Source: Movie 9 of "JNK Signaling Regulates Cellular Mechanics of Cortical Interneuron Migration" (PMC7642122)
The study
The authors culture explants of the medial ganglionic eminence (MGE) from E14.5 mouse embryos on a layer of dissociated wild-type cortical cells, film interneurons migrating out of them, and test what the kinase JNK does in this migration, using an inhibitor or gene deletion.

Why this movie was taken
It follows the centrosome in single migrating interneurons. Cells carry Dlx5/6-Cre-IRES-EGFP (green, fills the interneuron) and were electroporated with Cetn2-mCherry, a centrosome marker (shown in magenta). Three clips play one after another, the first introduced by a title card: one control cell (DMSO vehicle), then two different cells in 20 µM SP600125, a pan-JNK inhibitor. Open arrowheads mark the electroporated interneurons. A migrating cell has a leading process in front of the cell body, in which a cytoplasmic dilation (swelling) can form, and may have a trailing process behind. Confocal z-series, 40x objective, about 2 to 2.5 min apart; clock printed in the frames; scale bar 15 µm.

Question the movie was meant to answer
Where is the centrosome relative to the cell body and its processes over time, and does this differ between control and inhibitor-treated cells?

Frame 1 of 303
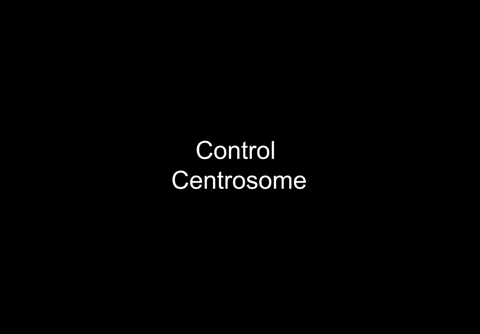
Cortical interneurons are born in the MGE and travel a long way tangentially to reach the cortex; here they leave an MGE explant and crawl over wild-type cortical cells. Each one extends a leading process that explores the path, then moves its nucleus in jumps. In work on migrating interneurons generally, a swelling forms in the leading process ahead of the cell body, the centrosome and Golgi move into it, and the nucleus follows, drawn by microtubules and dynein that link it to the centrosome and pushed by actomyosin contraction at the rear. The centrosome's position therefore reports whether the cell is preparing a forward step.

EGFP will outline the interneuron's cell body and processes, while Cetn2-mCherry, carried by centrin in the centrioles, will mark the centrosome within it. JNK phosphorylates microtubule regulators such as doublecortin and MAP1B, so blocking it with SP600125 could plausibly disturb how the centrosome is placed or held ahead of the nucleus, although the inhibitor can also hit other kinases.

No cell is visible yet: the card only announces the control, a DMSO-treated interneuron with JNK activity intact. It will set the baseline for the two inhibitor-treated cells, though one cell cannot show the range of normal behaviour.

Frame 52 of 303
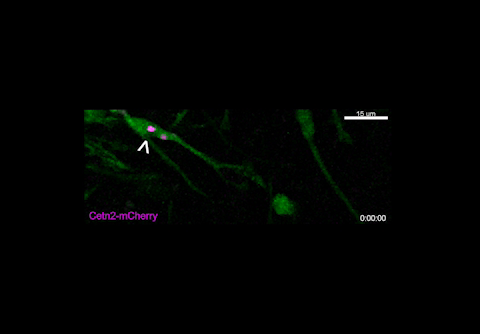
The control interneuron starts out polarised, with its centrosome marker on the side of the cell body that faces the leading process. The EGFP-filled process runs roughly 35 µm ahead and appears to fork toward its end, with a stronger branch and a fainter one. Interneurons typically sample directions with such branches before committing to one, although the faint branch could belong to a neighbour.

Cetn2-mCherry labels two spots about 5 µm apart: a brighter one in the front part of the cell body and a dimmer one farther forward, where the body tapers into the process. They may be the two centrioles, which are known to separate at times in migrating MGE cells, with one leading toward the process. An aggregate of overexpressed centrin could also make a second spot, so whether they move together will matter.

The clock reads zero, so this is a starting position. Whether the slight widening at the process base becomes a swelling is still open.

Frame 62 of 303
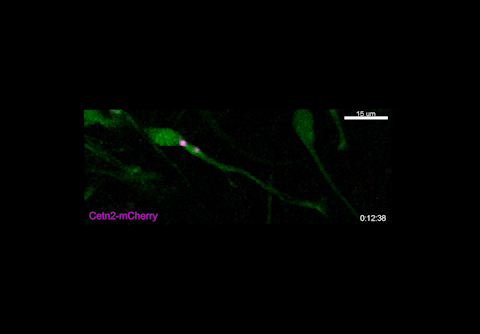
The control interneuron completes one stepwise advance: its swelling moves ahead first, then the cell body catches up. Within 2.5 minutes the process base has become a distinct swelling beyond a thin neck, which settles the earlier question. The dimmer Cetn2-mCherry spot rides inside it, advancing about 11 µm by five minutes and then nearly stopping. The cell body barely moves until after 7.5 minutes, then closes up on the swelling, covering roughly 5 µm in the last interval.

The two spots do not move together. The brighter one stays at the front of the cell body, so their separation grows to about 15 µm, then shrinks to 5 µm as it advances just ahead of the body. They could be separated centrioles, one in the swelling and one near the nucleus, but the dim spot briefly looks double, so the bright one could be an aggregate. Microtubule pulling or rear contraction probably drives the catch-up; neither is labelled.

Meanwhile the leading tip extends over 20 µm and briefly forks, while a side branch shrinks, consistent with choosing a path.

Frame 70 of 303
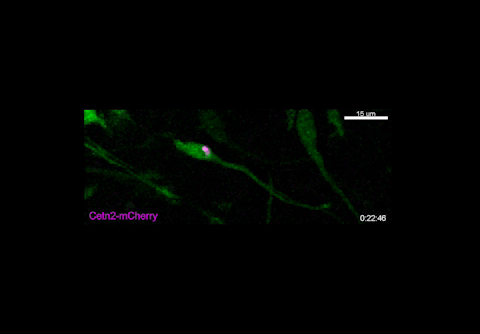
The control interneuron finishes its step: the cell body moves into the swelling and absorbs it, and the two Cetn2-mCherry spots come back together. The dimmer spot hardly moves by 15 minutes, while the brighter one closes on it, travelling about 4 µm as the cell body squeezes in behind. By 17.7 minutes the neck is gone, and body and swelling form one elongated outline. The body's centre advances about 8 µm in the first five minutes and under 4 µm in the next five, as the body becomes shorter and rounder.

The spots then stay about 1–2 µm apart in the front part of the body. This reunion favours two centrioles that separated and rejoined, but does not exclude an aggregate carried alongside. The front spot's pause as the body first arrives fits a forward anchor toward which the nucleus is drawn, but the anchor would be temporary: after 15 minutes the reunited pair moves a further 4 µm forward along with the body. Neither nucleus nor microtubules are labelled.

The leading tip splays, then narrows with little net extension, so advance now comes from the body. No new swelling has formed.

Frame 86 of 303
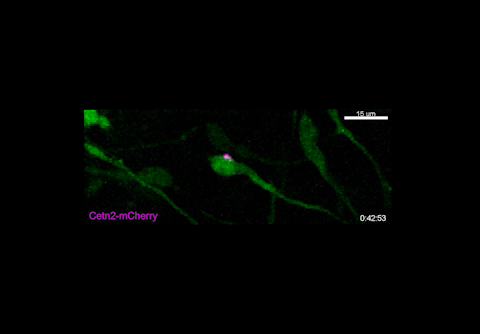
The control interneuron forms a second swelling, but this time the centrosome does not enter it before the cell body advances. By 27.8 minutes the process base has swollen a few micrometres beyond a narrow neck and stays thickened for about ten minutes, while the Cetn2-mCherry spots remain at the front flank of the body. The body shortens and rounds, perhaps through rear contraction, with little net progress between 33 and 38 minutes.

It then advances roughly 8 µm by 42.9 minutes, while the spots move only 5–6 µm and end up beside the body. The nucleus, which fills most of the body, has probably drawn level with the centrosome. This weakens the fixed forward-anchor idea: a swelling and a body advance need not follow clear centrosome entry, although a brief excursion could fall between samples.

The spots merge and resolve again within 1–2 µm, as expected for paired centrioles. The leading process lengthens early, keeping its direction.

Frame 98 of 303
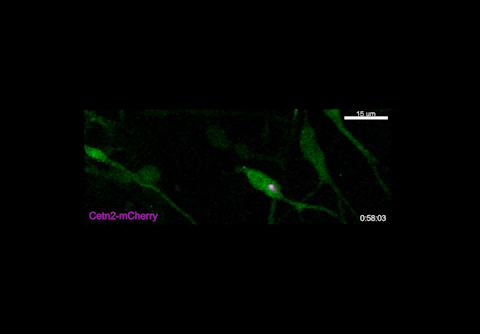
The control interneuron makes its clearest two-stroke step yet: the centrosome runs far ahead, holds, and the cell body then jumps to it. From beside the body, Cetn2-mCherry travels about 18 µm into the swelling by 50.5 minutes, while the body hardly moves. At 47.9 minutes the signal is drawn out over some 9 µm along the process, probably centrioles moving fast while the z-series was being recorded, or briefly pulled apart.

Both spots then stay 1–2 µm apart at the front of the swelling as the neck thins to a thread by 53 minutes and rethickens. Between 55.5 and 58 minutes the body covers roughly 12 µm, merging with the swelling and leaving a short trailing process, while the centrosome shifts only about 1 µm.

This restores support for a forward anchor, which the previous step had weakened. The delay between the two strokes shows that a centrosome ahead is not enough by itself to bring the body along. In interneurons generally, actomyosin contraction behind the nucleus is needed for the jump and microtubule pulling is thought to add a smaller share (PMC4396449), so contraction probably squeezes the nucleus through the neck here; neither is labelled. The leading process also forks farther ahead.

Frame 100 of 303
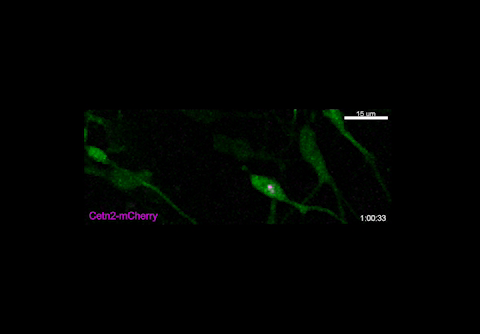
The control interneuron is in the tail of its jump: the rear still closes up while the centrosome holds its place. The back edge of the body advances a further 2 µm or so in 2.5 minutes, against roughly 12 µm in the previous interval, and the front moves only about 1 µm, so the body shortens slightly. Both Cetn2-mCherry spots stay within about half a micrometre of where they were, still less than 2 µm apart. The body has therefore slid past them, leaving the centrosome near mid-body, probably beside the nucleus, rather than at the front.

The trailing process thins to a faint thread ending in a small EGFP-filled bead that does not move. The bead is probably still stuck to the substrate, with rear contraction pulling the body away from it.

A stationary centrosome during late rear closure again fits an anchor that the body catches up with. The next step would need the centrosome to move forward again; no new swelling has formed.

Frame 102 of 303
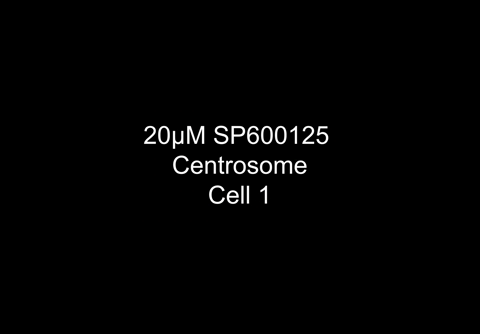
The control interneuron's record ends just after an hour, with the cell unchanged since the last note: the centrosome lies near mid-body and no new swelling has formed. It made three forward steps. Cetn2-mCherry clearly ran ahead into the swelling in the third, only the dimmer spot did so in the first, and neither did in the second. The baseline is therefore a centrosome that makes repeated forward excursions and is caught up by the body, not one always held in front.

The next cell is a different interneuron, in SP600125, which competes with ATP at JNK's active site; it is not yet visible. If JNK signalling helps microtubules and their motors place the centrosome, its excursions might become rarer, shorter or misdirected, even toward the rear. If JNK acts mainly on rear contraction, the centrosome could still advance without the body following. Because this is another cell, a difference could also be ordinary variation or an off-target effect.

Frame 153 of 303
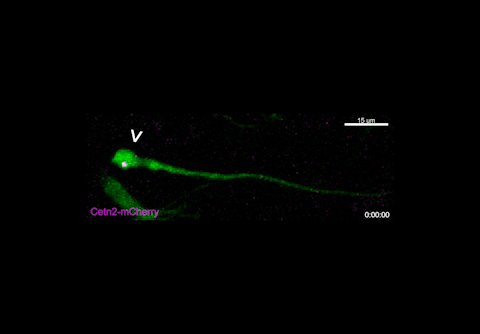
The first SP600125-treated interneuron is still clearly polarised, with one long leading process and no visible trailing process, but its centrosome is not placed ahead of the cell body. Cetn2-mCherry forms a single compact spot beside the middle of the rounded body, so the two centrioles are probably too close to resolve. A small EGFP-filled thickening lies about 10 µm ahead of the body's centre, beyond a narrower neck, and contains no clear centrosome signal. The process runs unbranched for more than 80 µm, so acute JNK inhibition has not removed this cell's long axis, although that axis may have been built before the drug was added.

The position alone does not show a defect: the control's centrosome also lay beside the body after a step and when its second swelling formed. This cell could be between steps, or its centrosome could be failing to enter the swelling. The test is whether the centrosome now advances into it.

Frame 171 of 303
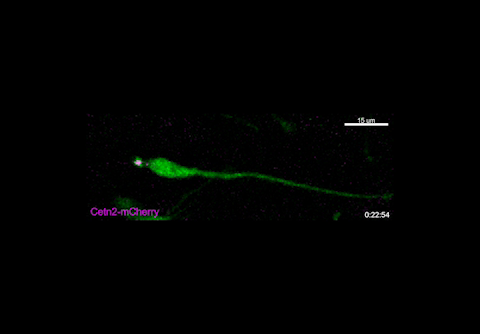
The SP600125-treated interneuron makes a full forward jump with its centrosome at the back, so the test set in the last note is answered: Cetn2-mCherry is never seen in the swelling. The bright spot lies at or behind the middle of the body for the first ten minutes, while the neck thins to a barely visible thread, the rear draws in about 4 µm and the body rounds up. It sits at the front flank from about 13 to 18 minutes, then swings some 3 µm to the rear edge by 20 minutes, before the body has moved. Within the next 2.5 minutes the body covers some 11 µm and fuses with the swelling, leaving the bright spot in a small EGFP-filled trailing bead.

The rearward swing comes first, so the centrosome was not simply overtaken while waiting; it was probably already loosely held. Nuclear advance apparently did not require it ahead. Rear actomyosin contraction, unlabelled here but needed for nuclear jumps in interneurons generally (PMC4396449), probably supplied the push. JNK inhibition may have weakened the centrosome's coupling to the nucleus or leading process.

A much fainter signal in the front of the body early on, and another between bead and body at the end, could be a separated centriole, with the bright spot an aggregate left behind. One step cannot establish a drug effect.

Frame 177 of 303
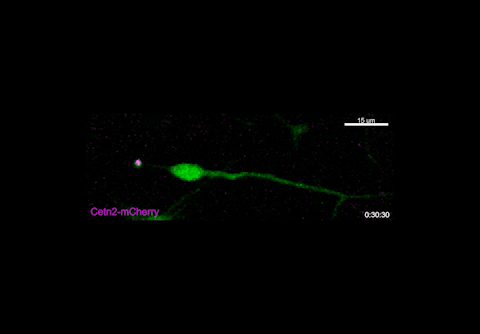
The SP600125-treated interneuron advances again by drawing in its rear, while its bright centrosome marker stays behind. The bright Cetn2-mCherry spot does not move from its EGFP-filled bead. The back of the body creeps only about 1 µm over five minutes, then moves some 6 µm in the last 2.5 minutes as the body shortens and rounds; its front gains about 2 µm. That rear-weighted shape change fits actomyosin contraction and ends with the marker about 17 µm behind the body's centre, joined by a faint thread, so the bead is probably stuck to the substrate.

In the control, the body caught up with a centrosome waiting ahead; here it leaves the bright marker farther behind. The faint second spot has gone from the gap, and by 25 minutes a spot of similar strength lies inside the rear of the body, fading toward noise by 30 minutes. It has probably entered the body, and could be a centriole that keeps up with the nucleus. The bright spot would then be its partner, or an aggregate, so the whole centrosome may not have been left behind.

A side process joins near the leading tip; it was first visible as a separate fragment, so it may be a neighbour's rather than a new branch.

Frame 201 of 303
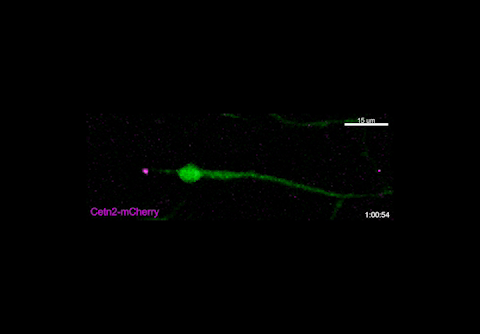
The SP600125-treated interneuron has stalled: over 30 minutes its body makes no further jump, and its bright centrosome marker stays behind it. The body rounds up within the first five minutes as its rear draws in and its front pulls back slightly, then its centre shifts only about 1 µm. The control made three steps in about an hour, although pauses also vary between cells.

The bright Cetn2-mCherry spot creeps unevenly about 4 µm, partly toward the body, so it still trails by roughly 15 µm. This weakens my idea of a bead fixed firmly to the substrate. Its EGFP rim dims, while the thread behind the body becomes a clearer trailing process, probably refilled with cytoplasm and slowly retracting.

The base of the leading process thickens mildly over about 10 µm, but no distinct neck forms and no clear centrosome signal enters it. A weak point of signal recurs in the rear half of the body, at 33, 48–51 and 56 minutes, and is not seen in the process, so it is more than random noise. It fits a centriole retained beside the nucleus, though it is too faint to identify. The cell keeps its long axis, so it has stopped advancing without losing polarity.

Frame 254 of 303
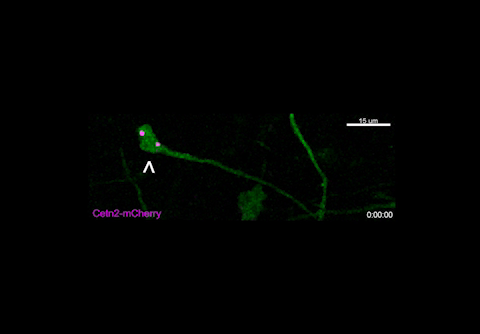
The second SP600125-treated interneuron starts out polarised, but its centrosome marker is split across the cell body. One Cetn2-mCherry spot sits where the body tapers into the leading process. The other, slightly larger, lies about 7 µm away on the rear flank. They may be separated centrioles, one facing the process and one left behind the nucleus, which probably fills the space between them; an aggregate could again account for either.

Separation alone is not a drug effect, because the control's spots parted by up to 15 µm and rejoined. There, however, both stayed at or ahead of the body's front in that step, whereas here one is rearward from the outset.

The body is elongated at an angle to a process of roughly 60 µm, with no trailing process and no distinct swelling yet. The long axis again survives inhibition. The first treated cell's record ended with its marker trailing, so the test is whether the front spot here advances and the rear one follows or is left behind.

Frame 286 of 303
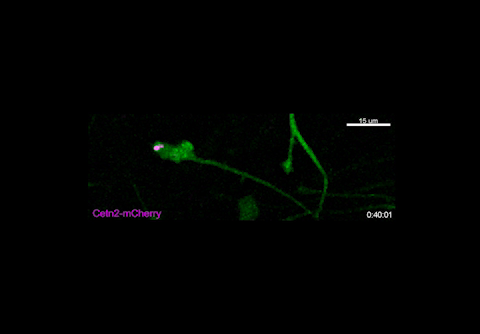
The second SP600125-treated interneuron builds a normal-looking swelling and, after a long wait, jumps into it, but its centrosome never visibly goes ahead and ends up at the rear. The larger Cetn2-mCherry spot first crosses the body and joins the other by 10 minutes. They then stay within about 2 µm of each other, which favours two centrioles over an aggregate.

By then the swelling lies about 12 µm ahead of the body's centre, and it persists for over 25 minutes while the neck thins and the body rounds up. The centrosome waits in the front part of the body, near the neck's entrance. From 27.5 to 37.5 minutes both spots fade to about a third, probably near the edge of the imaged depth, so a brief excursion could be missed here. The jump itself is fast: between 37.5 and 40 minutes the body merges with the swelling, while both spots stay within about 2 µm of their place and regain their brightness, as the nucleus probably slides past.

This repeats the first treated cell's jump without a leading centrosome. JNK inhibition therefore seems to spare swelling formation and the ability to jump, probably by rear actomyosin, and to weaken forward entry or anchoring of the centrosome. The control's second step also lacked entry, but left its centrosome beside the body rather than behind.

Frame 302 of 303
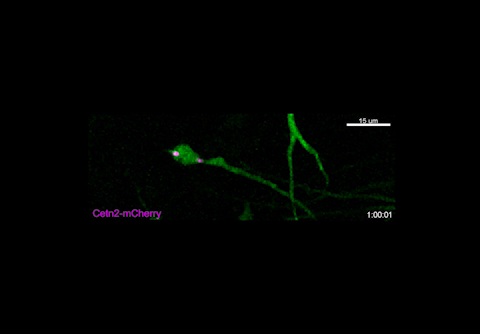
The second SP600125-treated interneuron finishes its jump by leaving its centrosome behind, then partly brings it forward again. By 42.5 minutes the rear of the body draws in 4–5 µm, stranding both bright Cetn2-mCherry spots in a thin trailing process, roughly 8 µm behind the body's centre. They remain there until about 50 minutes.

The spots then part while the body barely moves: the dimmer enters its rear by 55 minutes and reaches its front by 60, a shift of about 10 µm, as the trailing process retracts and brings the brighter one to the rear flank. The spots at front and rear keep roughly the one-to-two brightness ratio they had before parting, which supports this tracking, although a much fainter third signal already in the front of the body leaves some doubt. Passage past a stationary body suggests active microtubule-based transport, perhaps of one separated centriole, though an aggregate remains possible. A new swelling forms ahead, but the front spot stops short of it.

Both treated cells therefore advanced with a bright marker trailing, which the control's never did, and this one gained only about 14 µm in an hour against about 50 µm in the control. JNK inhibition probably destabilises forward centrosome positioning without abolishing its movement; two cells and one inhibitor cannot prove this.

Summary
Migrating interneurons advance in jumps: a swelling forms in the leading process, then the cell body, probably filled by its nucleus, closes up on it. In the control, Cetn2-mCherry tended to lead. During the first step (0–20 min) the dimmer spot entered the swelling and the brighter one rejoined it. During the second (about 28–43 min) neither was seen to enter. In the third, both reached the swelling by 50.5 min and held there while the body jumped between 55.5 and 58 min.

In the first SP600125-treated cell the bright marker swung to the rear edge by 20 min, the body jumped at 20–23 min and left it behind, and after a last rear contraction the cell stalled until 61 min. The second kept a swelling for over 25 min and merged with it within 37.5–40 min. Both its bright spots trailed from 42.5 to about 50 min, then separated, one reaching the body's front by 60 min. Over about an hour the control body gained about 50 µm, the treated ones about 23 and 14 µm.

Pushing by rear actomyosin, helped by microtubule pulling, probably moves the nucleus (PMC4396449); neither was labelled.

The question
The movie answers this partly. The control's centrosome stayed at the front of the body or beside it, with excursions into the swelling (frames 62 and 98), and the body caught up (frames 70 and 100). In both inhibitor-treated cells, no clear signal entered a swelling and the bright marker fell into the trailing process (frames 171, 177, 201; 286, 302). The same study's cilium movie agrees: a control cilium ran ahead with the swelling, and a treated cell left its ciliary marker behind. But frame 86 shows a control step without entry, and frame 302 shows a treated spot back at the body's front. In the first treated cell a faint second signal appears to stay in the body, so the whole centrosome may not have been lost; in the second, the spots dimmed from 27.5 to 37.5 min, when a brief entry could be missed. One control, two treated cells, 2–2.5 min sampling, possible centrin aggregates and one imperfectly selective inhibitor cannot establish JNK's role.

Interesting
1. Treated cells, and the control's second step, advanced without a visibly leading centrosome, and the treated jumps still took under 2.5 min. Rear contraction may suffice for the jump, with slowing coming from longer waits; a treated cell in the study's nucleokinesis movie also held a swelling for over 30 min before merging. I am fairly sure of the movement, less of the cause. Test: label nucleus, myosin and microtubules, image every 10–20 s, and inhibit myosin or dynein locally.

2. Two spots separated by up to 15 µm in the control and rejoined; they also separated in the second treated cell. Centrioles may divide tasks, one leading and one staying near the nucleus. Moderately sure; aggregates could mimic this. Test: co-label endogenous centriole and pericentriolar proteins, and distinguish mother from daughter.

3. The treated centrosome may be loosely anchored rather than immobile: in the first cell it swung to the rear before the jump, and in the second one spot travelled about 10 µm forward past a nearly stationary body. In interneurons lacking N-cadherin the centrosome also wanders from front to rear of the nucleus (PMC4522564), so adhesion is one possible route for JNK. This is tentative, from two events. Test: film microtubule plus ends, dynein and N-cadherin with the centrosome, in JNK-deleted cells with and without rescue.

